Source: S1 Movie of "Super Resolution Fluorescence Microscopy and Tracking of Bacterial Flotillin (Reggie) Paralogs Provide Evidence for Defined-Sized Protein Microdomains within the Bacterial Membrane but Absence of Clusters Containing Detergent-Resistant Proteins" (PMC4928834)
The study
The authors use fluorescence microscopy of living cells to study the size, make-up and movement of assemblies of flotillins, a conserved family of membrane proteins. The bacterium Bacillus subtilis has two, FloA and FloT.

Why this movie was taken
It belongs to the single-molecule experiments on how many labelled molecules a FloT spot holds. Live B. subtilis cells make FloT fused to the yellow fluorescent protein YFP as their only source of FloT. White signal is YFP fluorescence. A 514 nm laser focused to a patch of about 5 x 5 µm excites, and can bleach, the YFP while a fast EM-CCD camera records a continuous stream of 20 ms exposures (50 frames/s). The file has 300 frames, which would be about 6 s if every exposure is kept. There is one panel, with no clock or scale bar. The caption does not explain the green outline and red circle; they seem to mark one cell and one chosen spot.

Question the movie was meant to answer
How does the brightness of individual FloT-YFP spots change from frame to frame under continuous illumination, and what does this say about the molecules in them?

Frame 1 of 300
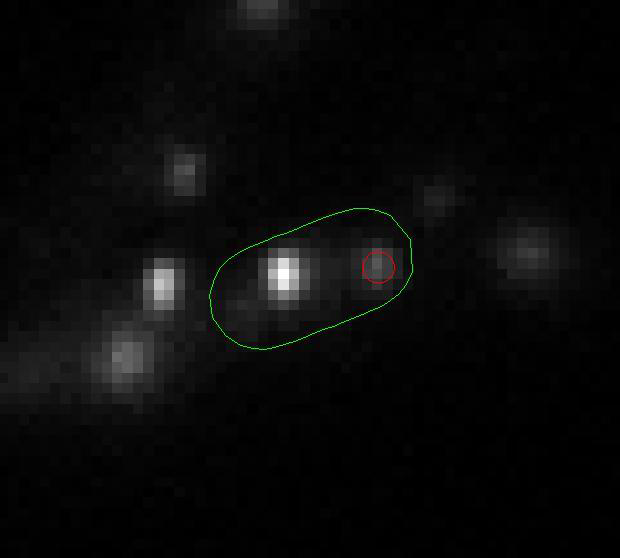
FloT is sitting in the *B. subtilis* cell membrane as a few discrete assemblies rather than as an even coat: the outlined cell carries one intense FloT-YFP spot just to one side of the cell middle and the circled spot, about a third as bright, near the opposite pole, with little signal between them. From other work, FloT anchors to the inner face of the membrane by a hairpin and oligomerises through its SPFH domain (PMC4312047), its C-terminal repeats help to set the size and number of foci, which rearrange within the membrane over seconds (PMC4409396), and flotillins keep the membrane fluid (PMC7360373).

Because the fusion is the only FloT in these cells, no untagged FloT should hide in an assembly, although some YFP may be immature and dark, and FloA, which shares FloT sites (PMC4409396), is not seen. The laser will destroy fluorophores irreversibly, one molecule at a time, so a spot should dim without FloT having to leave. The size of the last single-molecule steps, compared with the starting brightness, gives a count of molecules.

At this first exposure most YFP is probably still unbleached. The unequal spots, here and in neighbouring cells, suggest that assemblies hold different numbers of FloT, but focus and position in the narrow laser beam also affect brightness. The sharpest spots all have much the same small width and are probably diffraction-limited, while two neighbours are about a third broader and probably out of focus, so apparent width does not give assembly size.

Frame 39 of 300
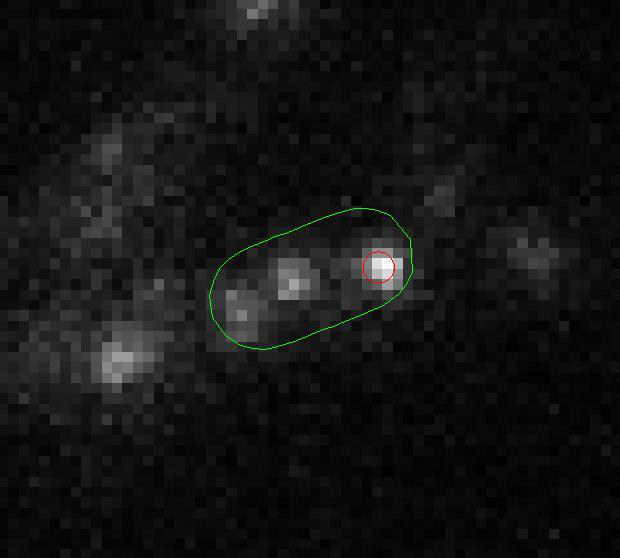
The laser has probably destroyed or darkened most working YFP in the cell's initially brightest FloT assembly within about a quarter of a second. Measured against background noise, the assembly is down to about a third of its first brightness by frame 12, when the circled one overtakes it. It does not then fade steadily: it is almost lost at frame 29, and by frame 34 is back to about a fifth of its starting brightness.

The circled assembly loses YFP far more slowly. It stays roughly constant against the noise until about frame 35 and is lower by about a third at 39, so its apparent rise at the start comes from display rescaling and not from FloT gain. Both stay almost in place, so loss of YFP light explains the dimming better than FloT leaving. Different local laser intensity or focus could make the two fade at different rates.

Bleaching alone does not explain the recoveries. A weak focus toward the cell's far pole comes and goes, clear at frames 14 and 39 but hardly detectable at 30 and 33, and two in neighbouring cells also fade and return. In other work single YFPs stay lit for about 0.5 s and then blink on a scale of tens of milliseconds (PMC4571581). Such blinking, or small movements out of focus, could give these swings, so a single dimming is not yet a bleaching step.

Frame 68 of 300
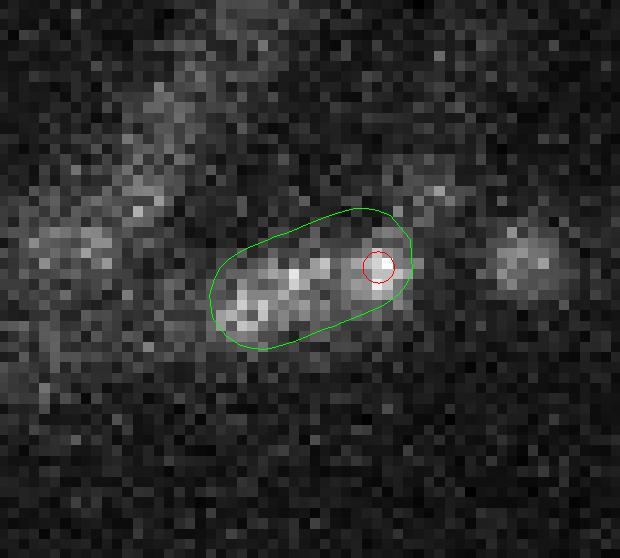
Individual FloT assemblies are now rising and falling independently, as expected when few fluorescent YFPs remain in each. The circled assembly dominates until about frame 54, then loses nearly half its light in one exposure, is weakest at 61 and relights by 66. Meanwhile the mid-cell assembly (the cell's first, brightest one), weak from frames 49 to 52, is the cell's brightest at 58 and 63. It clears the noise far better at 63 than at 49, so this is a real recovery. It reaches only about a fifth of its brightness at frame 1, however, so most of the early loss has lasted, which fits bleaching, with blinking among the YFPs that remain.

Both stay in place, so FloT exchange between them is unlikely; YFP blinking is the simplest explanation for the swings, though membrane movement through focus could contribute. At frame 68 the circled spot leads again, but noise now almost matches the signal and both spots have dropped since 66, so its lead reflects rescaling, not a return. The faint glow between them could be out-of-focus FloT or autofluorescence. The neighbouring cell's bright focus has faded almost completely, probably by bleaching, but since it came back before, only continued darkness would show that.

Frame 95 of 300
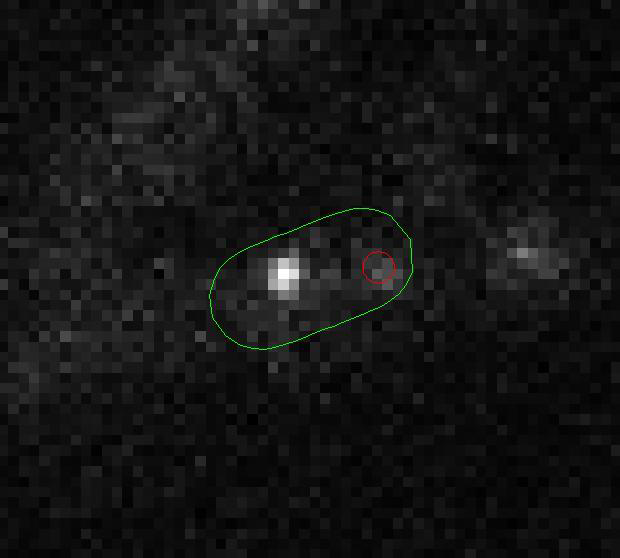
The mid-cell FloT assembly still holds working YFP and keeps flashing: it is nearly lost at frames 84 to 88, lit at 89, dim at 91, partly lit from 92 to 94, then at frame 95 a compact focus far above the noise. At 95 its signal against the noise roughly doubles in a single exposure, so more YFP probably lit than at 94, though an assembly moving into focus or into this site is also possible. The rises themselves cannot be bleaching.

The other assemblies switch on their own schedules. The far-pole focus is strong from 73 to 75 and at 77, then fades to a faint glow, while the circled assembly leads for most of frames 81 to 91, equalled by mid-cell at 89, and is weak by 94 and 95. Rescaling exaggerates that last drop, but the circled spot also falls relative to a neighbouring cell's focus, so some is probably real. FloT crossing between these sites within a few exposures would be very fast for a membrane assembly, so independent blinking fits better.

For counting, a dark assembly is therefore not an empty one, and only dimming that lasts can suggest bleaching.

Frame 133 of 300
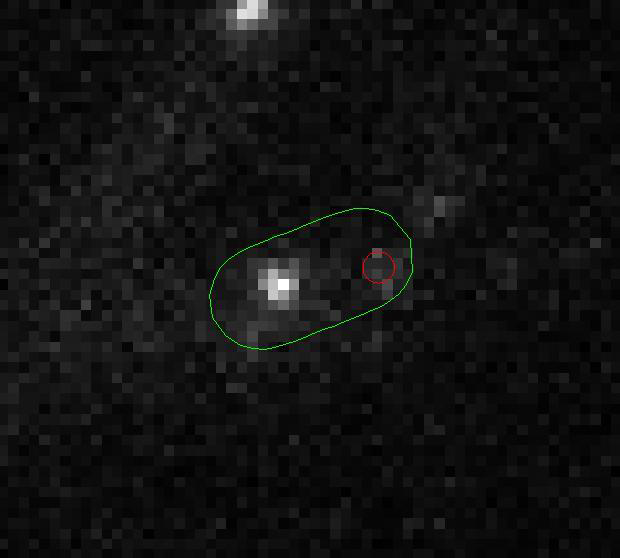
The mid-cell FloT assembly goes through another bright, dim, bright cycle, with a changing number of working YFPs probably lit. It peaks at frame 100, flickers strongly from 107 with lows at 107, 113 and 116, and then stays lit from 119 to 133, about 0.3 s without a dark exposure. Its lit level varies about threefold within that stretch, so probably more than one YFP is still active. Its centre wanders by about a pixel, which could be slight membrane movement, different FloT molecules lighting up, or photon noise.

The far-pole assembly really lights up around frame 113: its signal against the noise rises several-fold from its level near 100 and is lost again by 118, just when mid-cell is low. The circled assembly keeps its own schedule, brightest at 118 and 119, near background by 125, partly back at 127 and weak again at 133; blinking, bleaching or focus could explain this. A focus in another cell, at the edge of the field, brightens about fivefold against the noise from 120 to 133, so these changes are local to each assembly rather than a laser fluctuation.

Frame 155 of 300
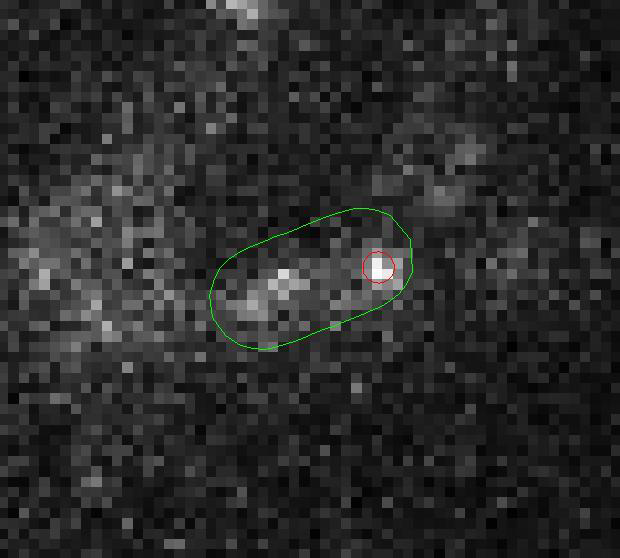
FloT assemblies keep blinking with few active YFPs: the mid-cell focus drops about threefold in one exposure at frame 135 and is dark at 137, while the far-pole and circled ones show; all three are weak at 140, and mid-cell flashes at 145 and again at 148 and 149 before going dark at 150.

Frame 151 does not fit blinking. Nearly every assembly, in all the cells, is bright together and far above the noise, in the same pattern as frame 1. Independent YFPs would not recover in unison for one exposure, and new FloT could not assemble or its YFP mature in 20 ms. Most likely this is one early exposure put in the wrong place. The neighbours that faded fastest after frame 1 are even brighter here relative to mid-cell than at frame 1, as if it was taken just before it. Frame 152 continues where 150 stopped, with the circled spot leading and the same neighbouring focus lit, so there is no sign of a dark pause or a new decay. I would not read frame 151 as biology, and it shifts later times by one exposure at most.

By frame 155 noise rivals the signal and the circled assembly outshines mid-cell, in line with the low levels before 151.

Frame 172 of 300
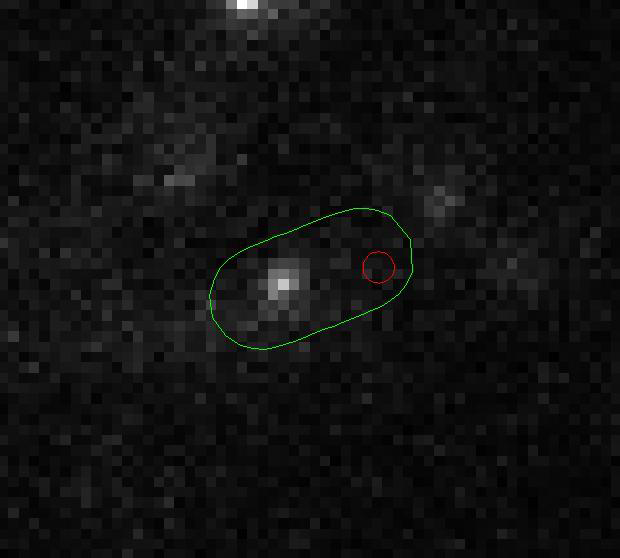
FloT's mid-cell assembly once more keeps working YFP after a dark spell: it is nearly lost from frame 159 to 161, faint at 162 and 163, then a compact focus from 164 that is strongest at 165 and 171 and still lit at 172. It brightens over several exposures, so YFPs probably left dark states in turn, though movement into focus could add to it. It returns at the same membrane site, which favours blinking over a new assembly arriving.

The circled assembly, bright at 155, falls to near background by 162 and is darkest at 172, perhaps from bleaching, though it has recovered from such lows before. A focus close to the far pole is lit at 160 and 161, gone at 162, and lit again at 164 and 165 while mid-cell is also bright. Both sites showing together makes two separate assemblies likelier than one moving between them. This polar focus sits two or three pixels from where that glow lay at 155; a further assembly, a small membrane movement or noise could each explain the difference.

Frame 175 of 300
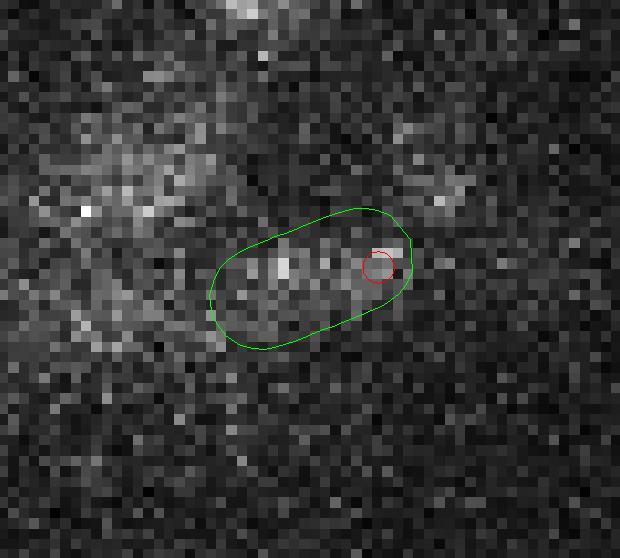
FloT's mid-cell assembly loses nearly all its fluorescence within a single exposure step: it is a compact focus at frames 172 and 173, then almost gone at 174. A focus in the neighbouring cell at the field edge stays well above the noise at 174, so neither rescaling nor a laser dip explains the loss. An all-at-once drop, with no gradual fade, is what one remaining YFP, or very few, would give on bleaching or entering a dark state. Such a step could estimate the brightness of one molecule, but this site has recovered from darkness before, so permanent bleaching is unproven. Movement out of focus in about 20 ms is possible but less likely.

By 175 the edge focus has weakened too, one exposure later, as expected for independent emitters. The noise is now stretched, so the faint patch by the circle and the bright pixels near mid-cell are not clear recoveries. The diffuse glow within the cells is probably autofluorescence or out-of-focus FloT, exposed by the rescaling.

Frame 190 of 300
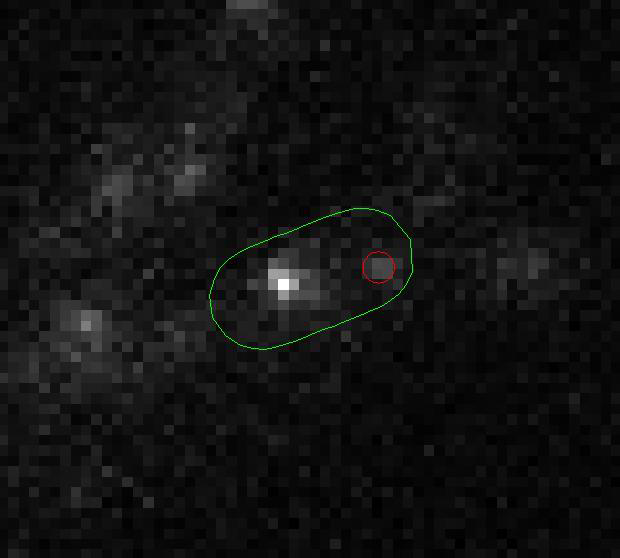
FloT's mid-cell assembly lights up again, so the all-at-once loss at frame 174 was probably not permanent bleaching of this site. It stays near the noise through 180, flickers at a modest level from 181 to 187, then climbs over three exposures to a compact focus far above the noise at 190. This fits YFPs leaving dark states, though fresh FloT-YFP or movement into focus could also restore light. The signal against the noise at 190 is about half as high again as just before the loss at 174, which may mean that more than one YFP is lit.

Other assemblies keep separate timing. The far-pole focus shows at 180 and is gone by 181, while the circled assembly lights up by 180, is strongest at 182 and 183, and weakens by 187. Far-pole FloT would have to travel about a quarter of the cell in one exposure to become the mid-cell glow at 181, so independent blinking fits better. A neighbouring focus, strong from 180 to 189, drops sharply at 190. Counting therefore needs many traces, not one drop.

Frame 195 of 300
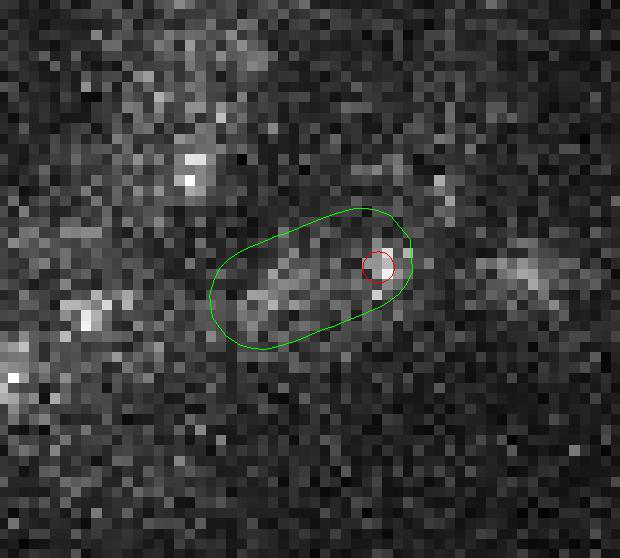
FloT's mid-cell assembly loses its light again, this time over two exposures: it is strong through frame 192, clearly weaker against the circled assembly at 193 and not distinguishable at 194. Two YFPs going dark in turn would do this, in line with my guess that more than one was lit at 190, but so would one YFP switching off partway through the 193 exposure. At 195 only a diffuse glow remains there, so the loss is real, though still not proof of bleaching.

A neighbouring cell's assembly blinks faster: bright at 191, lost at 192, weak at 193 and far above the noise at 194, at nearly the same site. Such a quick return favours a reversible dark state over new FloT arriving.

The circled assembly stays dim but detectable throughout. Its apparent surge at 195 mostly reflects rescaling once the brighter foci fade, so it shows some working YFP, not FloT gain.

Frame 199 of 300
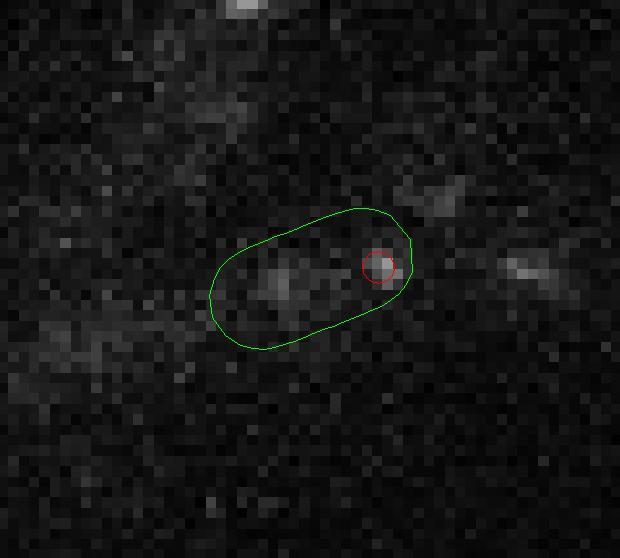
The circled FloT assembly still holds working YFP: it weakens through frame 196, is close to background at 197, then is a compact focus at the same site at 198 and 199. Beside it, the assembly in the cell past that pole stays visible from 197 to 199, so the recovery is not just rescaling. A YFP leaving a dark state within about one exposure is the simplest explanation, although a brief movement out of focus is possible.

FloT in the cells near the opposite pole behaves independently. One focus is lit at 195 and 196 but largely lost by 197, while another fades, returns near its old site at 197 and is a faint glow by 199, from blinking or bleaching.

The darkening of the whole field at 199 includes the noise, so it is not mass bleaching. A focus cut by the field's edge, present since 197, may be setting the display range. Against that lower noise, a weak focus shows near mid-cell, probably a partial recovery of that assembly.

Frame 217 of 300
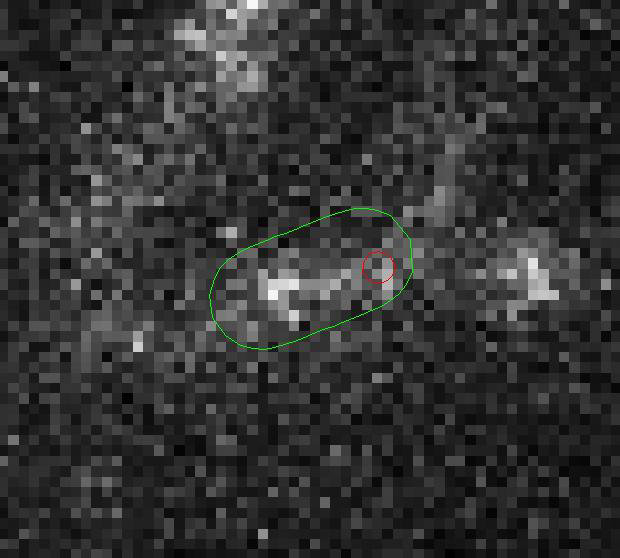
FloT's three assemblies in the outlined cell keep recovering and dimming on separate schedules, so each site still holds some working YFP. The circled assembly gains signal against the noise from frame 199, nearly doubling by its peak at 205, perhaps because more YFPs are lit or focus improves. It then weakens by 214 while mid-cell stays bright, so that loss is not just rescaling. Mid-cell itself relights at 201, dims by 205, is lost at 209 and 210 and is strongest at 213.

The far-pole focus is strong at 205, when mid-cell is nearly lost, and gone by 208, when mid-cell is compact again. This could look like one assembly shuttling, but both sites are clearly lit together at 203, which favours separate assemblies blinking. The assembly in the cell past the circled pole also fades by 205 and recovers by 208.

By 217 mid-cell is ragged and the circled spot near background amid stretched noise, so probably less YFP is lit in both. With these recoveries, permanent bleaching of the last YFPs remains unproven, and mid-cell's apparent split is probably photon noise.

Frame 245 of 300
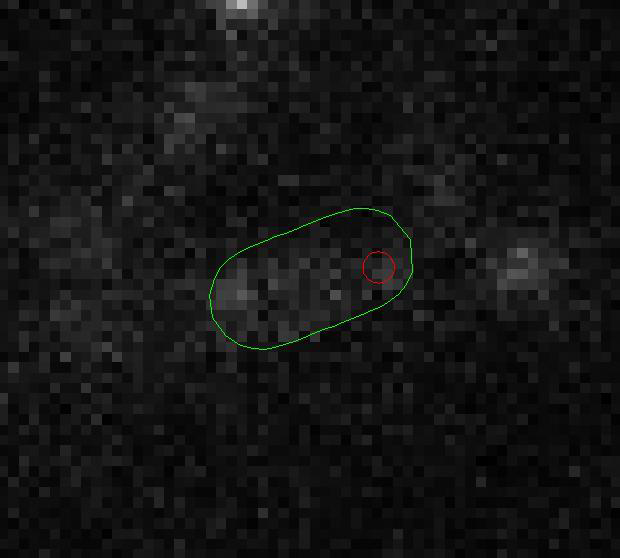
FloT's mid-cell assembly goes through further dark and bright spells at one membrane site, so it still holds working YFP late in the recording. It is compact at frame 222, weaker at 226, almost lost at 231 while the circled assembly stays visible, then strong at 236. Its return as one focus supports reading the split at 217 as noise around a dim assembly, and return to the same place favours reversible dark states over new FloT arriving, though focus could contribute.

The circled assembly keeps its own schedule: it recovers by 222, leads the cell's assemblies at 226 and 231, is weak at 236 and clearer at 240.

By 245 both are near background and only a faint far-pole glow remains. A focus at the field edge makes everything else look darker, but the assembly past the circled pole, fainter than the circled one at 240, now outshines it, so at least the circled loss is real. Blinking or bleaching could explain it; given earlier recoveries, only lasting darkness would favour bleaching.

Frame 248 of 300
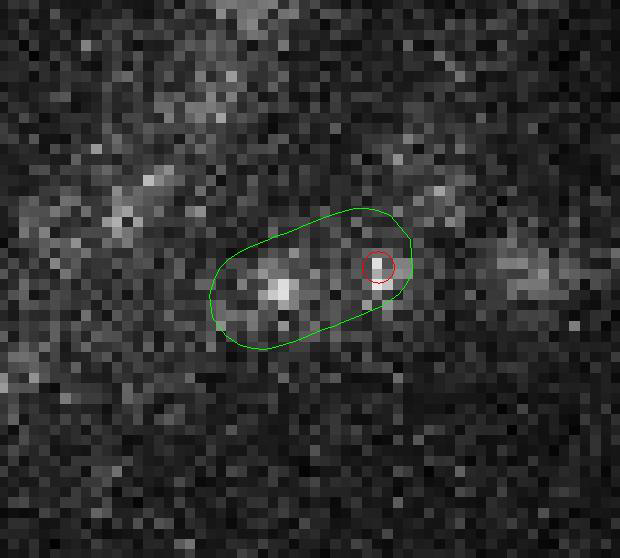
FloT's mid-cell assembly regains light at frame 248, so its loss at 245 was not complete bleaching. The site stays near background through 246 and 247, then stands out as a compact focus one exposure later. The noise is similar at 247 and 248, so rescaling cannot explain this. YFP leaving a dark state is the simplest cause, perhaps only one or two molecules.

The circled assembly also shows at 248, but its gain is small, no larger than its usual frame-to-frame scatter at this stage, so I would not claim a joint return of the two sites. A small shift of this cell through focus could brighten both slightly. A laser rise is unlikely, because the assembly past the circled pole does not brighten with them and the field-edge focus has faded since 246.

The weak far-pole glow is lost by 247, before mid-cell lights. FloT moving between these sites is possible, but with no focus visible on the way, independent blinking fits better. Scattered bright pixels in the neighbouring cells are too close to noise to count as FloT changes.

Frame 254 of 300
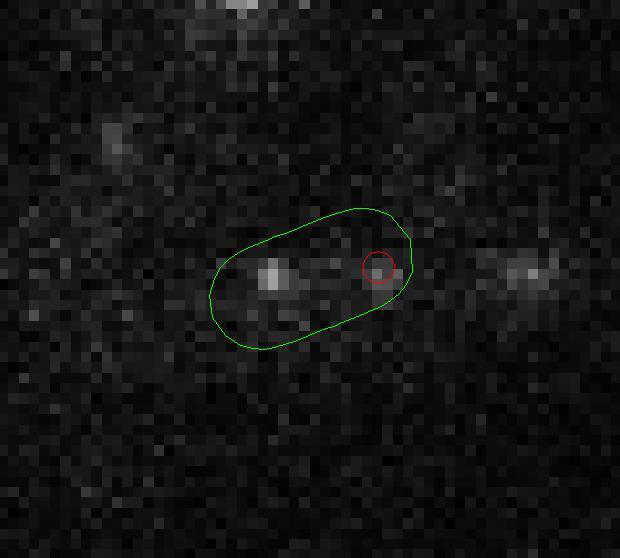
FloT's mid-cell assembly keeps working YFP lit for several exposures, then dims for about one. It is brighter at 249 to 252 than at 248, only a ragged glow at 253, and compact again at 254. The field-edge focus and foci in a neighbouring cell remain visible at 253, so rescaling alone does not explain the loss. Such a quick return to nearly the same place fits a brief YFP dark state better than bleaching or FloT leaving, although a short focus excursion is possible. Its centre wanders by a pixel or two, from photon noise, slight membrane movement or different molecules lighting up.

The circled assembly stays at a low, flickering level: weak at 249, about as bright at 250, 252 and 254 as it was at 248, and lower between. It probably still holds one or a few working YFPs, but these swings are close to the noise. Mid-cell brightens at 249 while the circled site does not, which argues against a whole-cell focus shift. By 254 the assembly past that pole is a firmer focus, again on its own schedule.

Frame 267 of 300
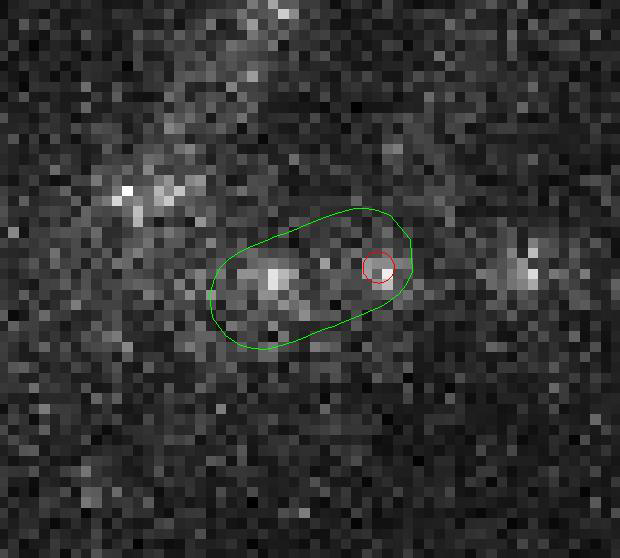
FloT's mid-cell assembly passes through another dark spell and recovers, so it still holds working YFP near the end of the recording. It is compact at frame 254 and lost at 256. Only a weak glow lies toward the cell centre at 258, and a focus is back near the old site at 261. The assembly past the circled pole stays visible throughout 256 to 261, so the loss is not just rescaling. A reversible YFP dark state is the simplest explanation, though focus could contribute. The site is ragged at 263, then firmer at 265 and 267.

The circled assembly is faint at 256, near background at 258 and clear again by 267. Losing the field-edge focus by 267 stretches the display and exaggerates this, but the circled spot also gains on the assembly past the pole, so either some YFP there relit or the other dimmed.

The neighbouring cell's focus is gone by 256. The patch in that region at 267 lies several pixels from it, so it may be other FloT assemblies lighting up, or partly noise; it does not establish movement.

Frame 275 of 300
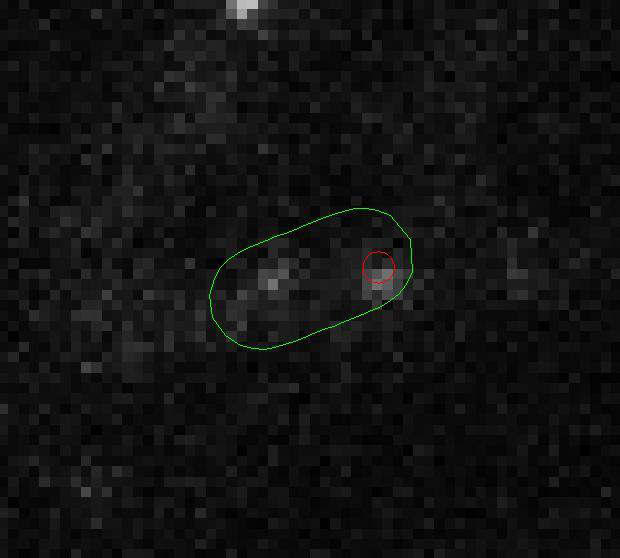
FloT's mid-cell assembly recovers once more while the circled one stays lit. The mid-cell focus is lost at frame 268 and remains only a weak glow through 271. It hints at a return at 272, is weak again at 273, and re-emerges at the same site at 274 and 275, so at least one YFP there can still leave a dark state. The circled assembly is the cell's brightest from 268 to 273, strongest around 270, and mid-cell comes close to it by 275. Its own signal against the noise varies little, so the two become comparable mainly because mid-cell relights, not because circled FloT is lost.

The general darkening by 275 is display rescaling: the field-edge assembly has regained light and now sets the range, so it does not show mass bleaching. The assembly past the circled pole does fade relative to the circled one after 267.

In the neighbouring cell, the bright patch shifts by about a quarter of a cell length between 267 and 268 and again to another place at 269, then is largely lost by 270. That is very fast for a membrane assembly, so different FloT sites lighting briefly is likelier than movement.

